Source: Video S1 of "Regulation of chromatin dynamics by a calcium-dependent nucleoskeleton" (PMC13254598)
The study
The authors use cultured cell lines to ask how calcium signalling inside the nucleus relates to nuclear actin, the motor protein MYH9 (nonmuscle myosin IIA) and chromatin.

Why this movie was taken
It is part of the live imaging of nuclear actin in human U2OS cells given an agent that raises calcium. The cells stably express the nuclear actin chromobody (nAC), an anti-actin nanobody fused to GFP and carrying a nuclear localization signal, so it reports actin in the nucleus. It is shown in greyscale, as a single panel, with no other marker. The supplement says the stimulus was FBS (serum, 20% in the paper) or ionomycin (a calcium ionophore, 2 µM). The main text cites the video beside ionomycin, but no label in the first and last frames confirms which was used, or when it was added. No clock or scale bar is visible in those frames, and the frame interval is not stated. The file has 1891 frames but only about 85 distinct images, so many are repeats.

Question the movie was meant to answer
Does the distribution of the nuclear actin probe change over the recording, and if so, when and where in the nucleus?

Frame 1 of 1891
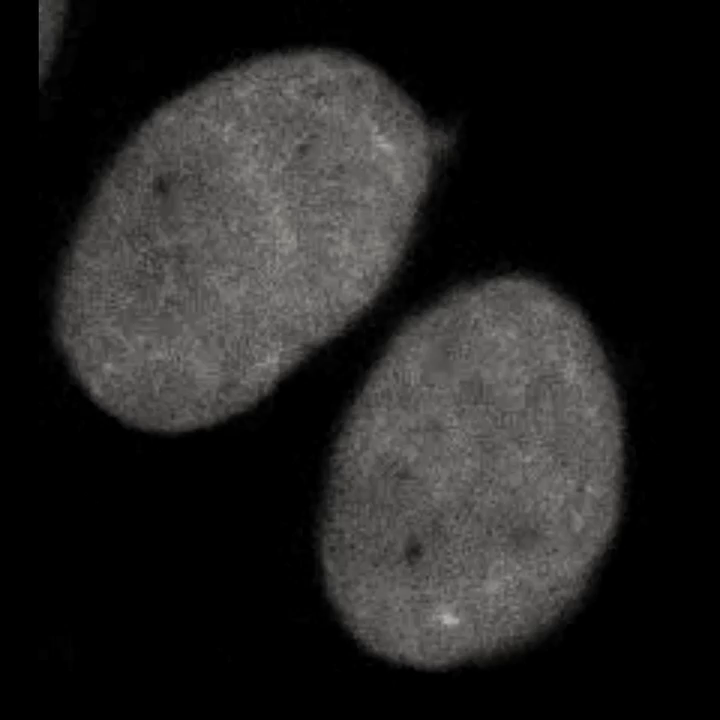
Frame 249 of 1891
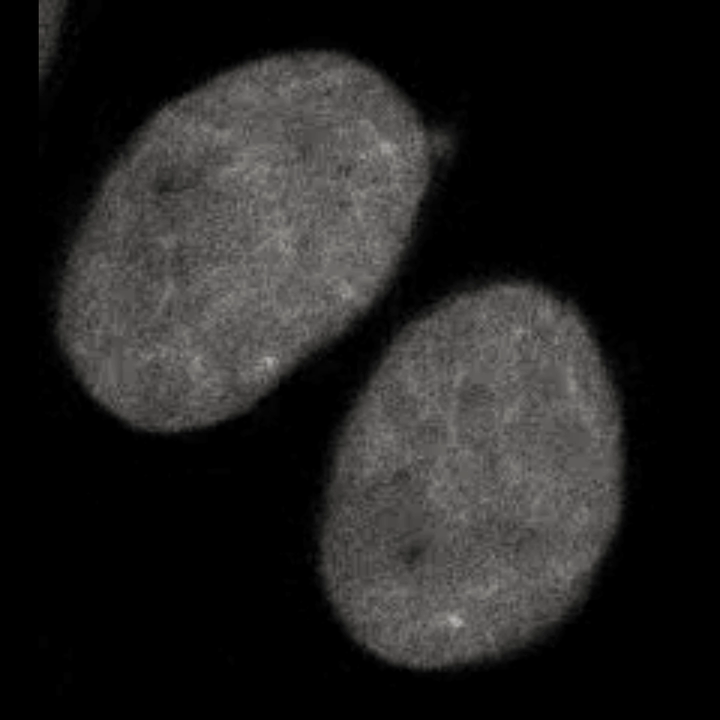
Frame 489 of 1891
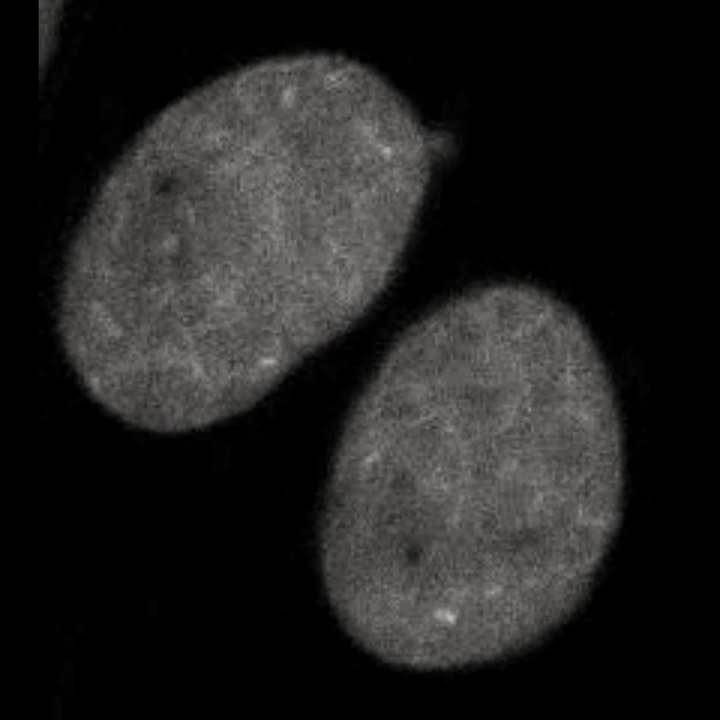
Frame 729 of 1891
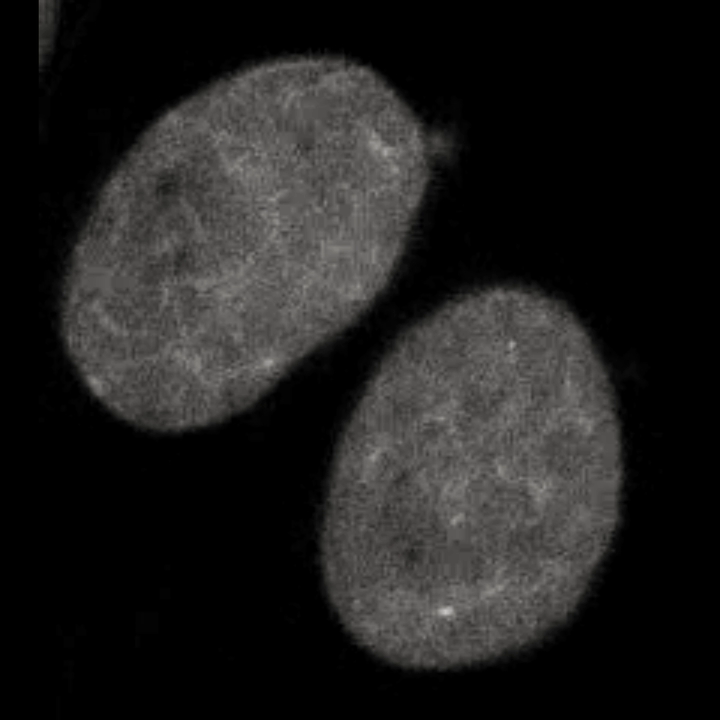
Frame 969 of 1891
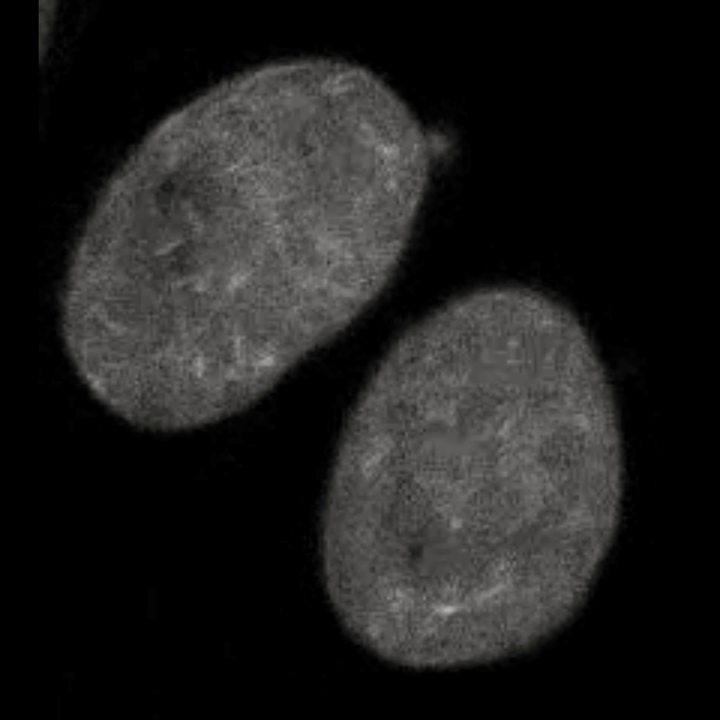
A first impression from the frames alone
Both nuclei shrink steadily in plane while the actin assemblies form. Seen: by 1809 the upper outline has lost about 9% of its area and the lower about 5-6% (values from the notes). Each loses a further 6-7% across the join at 1817. Internal landmarks draw together to a similar degree while the distance between the nuclei stays the same, so a change of magnification is excluded. The background does not mention contraction. Inference: water loss, cell rounding, or actomyosin and chromatin tension could cause it. If volume falls, crowding of actin and chromatin could itself promote filaments or make them easier to see, so shrinkage might be upstream of the actin change and not a by-product. The nucleus that contracts more also shows more strands, but with two nuclei this is only a hint. They could even share one cell.

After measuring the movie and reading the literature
Two nuclei contract in-plane while actin strands sharpen
In one film, two of two human cell nuclei draw inward by about 5-10% in area, contents included, while actin strands sharpen, but the film cannot show whether volume falls, what causes it, or whether the calcium-raising drug is needed.

Tests that would decide the meaning are missing: no nuclear height, vehicle control, baseline before stimulus, inhibitor or second movie. What follows rests on two nuclei in one film.

In 2 of 2 nuclei the outline shrinks and the contents move inward with it. From frame 1 to 1809 the upper outline loses 8.7% and the lower 5.5%, at a threshold tied to each nucleus's brightness. The size of the loss depends on threshold: it is 6-9% and 3-6% across settings. Dimming with a clipped black level explains under 1%. The nuclei stay 335-336 px apart, so zoom is excluded.

Matching inner texture, with the edges removed, gives 7-8% contraction in the upper nucleus and 8-11% in the lower. Every step contracts, 11 of 11 in each. A no-change test gives 1.000 and an imposed shrink is recovered. Some results fit less well: edges sharpen from 12 to 8 px, about a fifth of the blocks move outward, and in the lower nucleus interior and outline differ twofold. Focus drift may therefore contribute. The extra 6-7% at frame 1817 coincides with a change of gain and is less secure.

I infer that the nuclei most likely round up during a cell-shape response; this is untested. Reports that ionomycin moves actin to the nuclear periphery, and that calcium elevation is linked to cortex contraction, make it plausible. Water loss, focus and light damage remain. The nucleus whose outline shrank more did not become relatively brighter, which is weak evidence against loss of volume.

The suggested causal order is not supported. Interior contraction is half complete at image 27 in both nuclei; strand contrast is half risen at 25 in the upper, which is indistinguishable, and at 17 in the lower, which is earlier. Contraction leads in neither. Which nucleus contracts more depends on the measure, so the link to strand number fails as evidence.

The paper's text and supplement legends do not mention nuclear size. Figures 3, 4 and 5 plot filament-positive cells. By eye, nuclei in Fig. 3C are about 3-5% smaller at 60 s, and those in 3E look smaller too but are blurred. Supplementary images could not be displayed. The nearest paper opened, PMC6872576, covers ionophore, probe and timescale but gave no size result.

This is a real, modest, unreported change, probably a nuclear instance of a familiar cell response. Its safest use is as a caution: these strands are measured in nuclei whose geometry is changing.

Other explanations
1) Water/ion loss with true volume fall: about 20%. For: contents converge with the outline. Against: upper/lower brightness ratio stays 0.99-1.01 while area ratio falls to 0.966; weak, given bleaching, probe leak and unknown height. 2) Focus drift through a dome-shaped nucleus as main cause: about 15%, and a likely contributor. For: sharper edges and threshold-dependent area; lower outline and interior disagree. Against: same landmarks persist between adjacent windows (correlation 0.75-0.88) and converge in 11 of 11 steps with edges excluded. No z-stack, so not excluded. 3) Light dose or medium without drug: about 10%, untestable; interior brightness falls 20%. 4) Magnification, codec or display artefact of the main series: under 5%; fixed inter-nuclear distance, dimming simulation and null registration speak against it. The step at 1817 is less secure because gain and probably acquisition change.

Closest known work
Nearest opened: PMC6872576: calcium ionophore induces nuclear actin with a nuclear actin chromobody in NIH3T3, chromatin becomes more dynamic via INF2. Same: stimulus class, probe, minute timescale. Differs: no hit for nuclear size; its result does not suggest compaction. PMC5140269 (opened): ionomycin moves actin from cortex to ER/nuclear periphery within 60 s; no nuclear area in passages seen. PMC9913253 (opened): ionomycin/thapsigargin associated with actin cortex contraction, but several of its myosin blots were not conclusive; no nuclear size. PMC11549082 (opened in part): SUN2/INF2 calcium-triggered nuclear actin independent of nesprins. PMC7644884 (opened): model of cell shrinkage by cytoskeletal compression or ion loss. PMC12868199, PMC12727941, PMC13470300 (opened by keyword): no relevant nuclear shrinkage found. PMC8184862 (abstract only): actomyosin-linked nuclear shrinkage in keratinocyte differentiation. Left as new: only the measurement that 2 of 2 nuclei in this film contract in-plane with their contents while strands sharpen.

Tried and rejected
Magnification. Threshold, dimming and black clip as full explanation. Registration bias. Shrinkage first, strands later: contraction leads in 0 of 2. My own earlier statement that contrast clearly precedes contraction in both nuclei rested on outline half-times; interior half-times narrow it to the lower nucleus only. The small bleb beside the upper nucleus barely moves in the main series but jumps about 4 px at the join, so it is no firm reference. First registration run failed on non-finite values and was repaired. Supplement images could not be opened.

